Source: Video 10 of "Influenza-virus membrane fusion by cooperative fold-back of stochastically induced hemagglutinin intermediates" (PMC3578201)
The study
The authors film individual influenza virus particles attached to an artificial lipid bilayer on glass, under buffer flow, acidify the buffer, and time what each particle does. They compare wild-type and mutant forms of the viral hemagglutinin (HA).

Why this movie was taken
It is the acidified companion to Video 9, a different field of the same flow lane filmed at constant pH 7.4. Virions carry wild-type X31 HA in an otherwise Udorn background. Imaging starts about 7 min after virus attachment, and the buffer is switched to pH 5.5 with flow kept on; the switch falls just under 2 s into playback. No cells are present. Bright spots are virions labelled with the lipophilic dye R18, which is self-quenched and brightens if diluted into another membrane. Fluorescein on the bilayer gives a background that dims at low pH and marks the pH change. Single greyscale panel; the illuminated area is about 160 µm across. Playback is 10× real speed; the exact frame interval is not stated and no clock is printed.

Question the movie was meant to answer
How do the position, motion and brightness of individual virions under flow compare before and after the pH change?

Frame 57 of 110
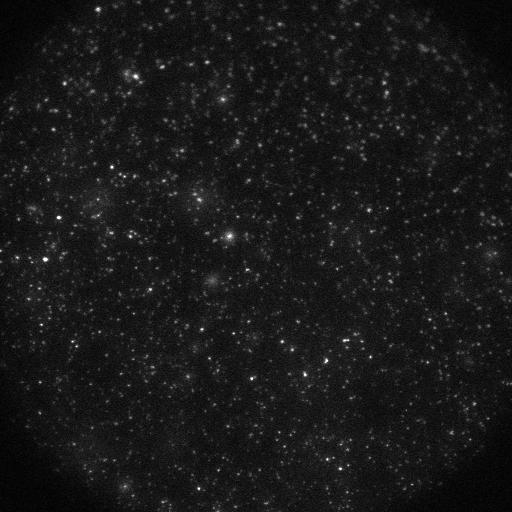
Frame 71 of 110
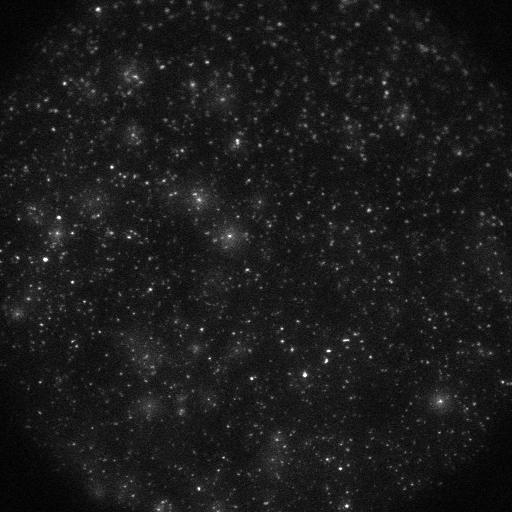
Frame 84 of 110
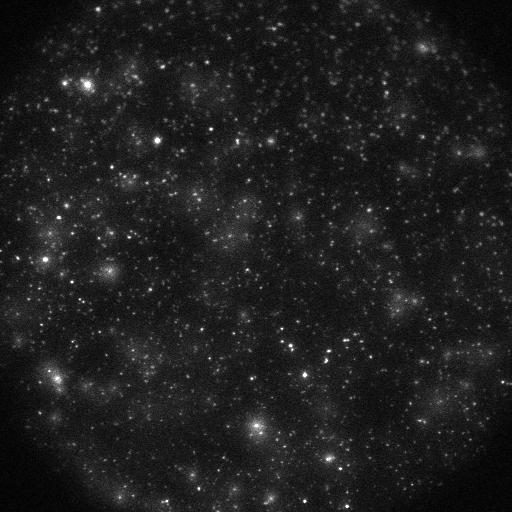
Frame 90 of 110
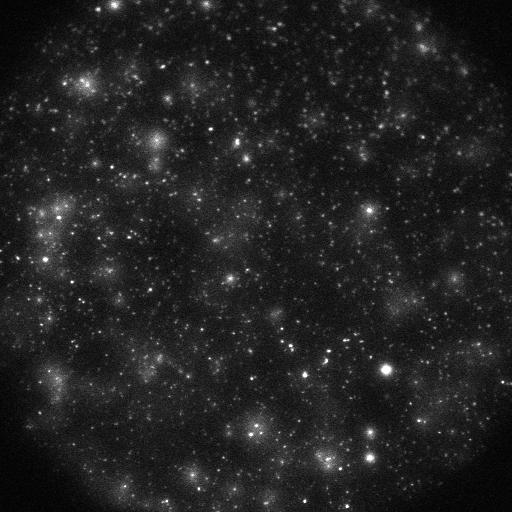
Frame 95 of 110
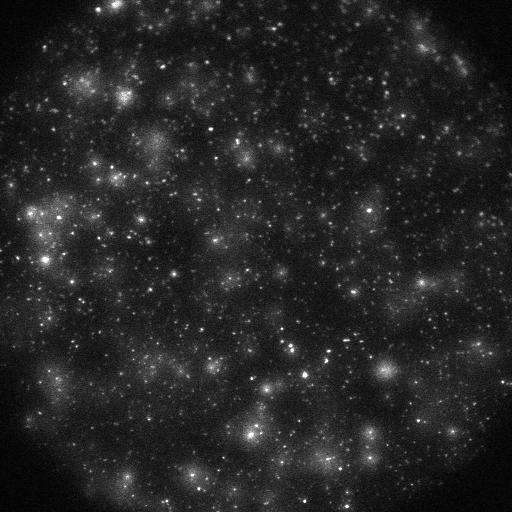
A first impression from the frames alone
A class of points switches on and stays sharp and bright for tens of frames without a halo. Frames: these points were absent or inconspicuous earlier, then remain compact and fixed for much of the rest of the movie with no spreading haze. That is unlike typical flares, which lose dye to the bilayer. Inferred options: virions arriving from upstream under acid and sticking at once through exposed fusion peptides; virion-virion lipid mixing that dequenches R18 without feeding the bilayer; or hemifusion onto an isolated membrane fragment or vesicle. Any of these would be a separate route from normal hemifusion.

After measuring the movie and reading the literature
Some stuck flu particles brighten without spilling dye
After acid, about 8 of 21 late 'switch-on' points in this movie were flu particles already in place that became two to five times brighter without a visible dye cloud, while most of the others look like particles arriving or stopping; the cause was not tested.

The cause of these events could not be tested: no movie labels leftover liposomes, uses two dyes, or removes upstream virus. What follows separates what is seen from what is inferred.

Influenza virions carrying self-quenched dye normally flash on hemifusion and feed a spreading haze. The first reader noticed points that switch on and stay sharp. They exist, but they are not one class. The left-centre point is a virion that slides in and stops at frames 18-26. The lower point is an added step on a faint doublet at frame 50-51, and it later gains a surround. One member of the later doublet was always there; the other rose over frames 78-81. A clean arrival at (207,62) goes from nothing to full brightness at frame 38. The paper itself fits such arrival and arrest steps, and the neutral movie shows them too.

Searching every position in frames 41-95 gave 22 compact, lasting events. Thirteen lay off any existing spot and mostly look like arrivals. Nine were centred within one pixel of a virion already in place; one had haze beforehand, leaving 8 of 21. Chance predicts under one. The neutral movie gave 3 of 50, and the arrest phase of the same movie 2 of 73. The same search found 46 ordinary flares, so halos are detectable. On-spot events gained about a tenth of a flare's light, and eight of nine kept at least 0.93 of the gain. Videos 1 and 3 show an excess; Video 2 does not.

Several measurements go against a special mechanism. The gain of on-spot events matches that of off-spot arrivals, rise time does not separate them, and three of the nine gain a late surround, leaving five without any. Arrivals also fall near residents somewhat more than chance at neutral pH. A second virion landing on the first is thus a serious rival.

The best single reading, at about even odds, is acid-triggered lipid mixing with a small membrane not joined to the sheet. The paper's liposomes were 200 nm, and it names unfused liposomes as places where virions arrest. Mixing between equally labelled virions would not dilute the dye.

Figure 1 and the text report arrests and hemifusion spikes but no brightening without a cloud. Papers on the same assay describe spread. What remains new is a small count in one movie, useful as a caution for scoring hemifusion by brightness alone.

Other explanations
- A second virion landing on a resident one (acid-driven clumping): for, gain equal to that of off-spot arrivals, one-frame steps at (72,233) and (305,375), and a mild excess of arrivals near residents even at neutral pH (36% within 3 px vs 21% by chance). Against, fitted widths of 5-7 frames at (423,137), (72,282), (218,209) and only 2 of 73 on-spot in the arrest phase. About 35%.
- Slow releasers with a narrow neck: for, late surround at 3 of the nine, one of which, (72,282), also falls to 0.76. Against, 8 of 9 keep at least 0.93 of their gain. About 10%.
- Virion-virion lipid mixing: equally labelled virions should not dequench each other (inference). About 3%.
- Artefact of drift, noise or scaling: controls give chance levels. About 2%.

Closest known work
Nearest: PMC3578201 (source, opened). Same: arrest steps, dequenching, unfused liposomes as defects. Different: no count or description of brightening without spread.
- PMC3150058 (2009 method, passages opened): hemifusion burst with an expanding cloud; about 50% of particles dequench; no cloudless class in the passages read.
- PMC5067655 (2016, passages opened): R18 spreads radially on hemifusion; no cloudless class in the passages read.
- PMC3407899 (2012 review, passages opened): spike then radial spread in single-virion assays; bulk dequenching of labelled virus with liposomes, the physics proposed here.
- PMC4755761 (2015, passages opened): unproductive HAs; nothing on dye confinement in the passages read.
- Floyd 2008 (PMC2556630) was not available; single-virus work with tethered vesicles was not found in the search.
What is left as new: only the count, 8 of 21 late compact events on an existing virion in this movie, and its absence from the neutral control.

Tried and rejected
- One class for all points: rejected.
- Rise time: on-spot median 1.7 vs off-spot 0.7 frames, p=0.29; does not separate.
- Size of gain: on-spot and off-spot alike; does not separate.
- 3-px neighbour test: neutral control also above chance, replaced by sub-pixel centring.
- Brightness of arrivals as evidence of earlier dequenching: not usable, the threshold selects bright events.
- Video 2 as a repeat: no excess.
- Stricter halo limit (<6) at gain >=20: 8 of 23 in Video 10 vs 9 of 221 in Video 9, so the excess survives; in Video 3 it weakens to 4 of 43.
- My earlier statement that about half of the neutral steps are transient was not counted; the count is 21 of 75 lost within 25 frames.

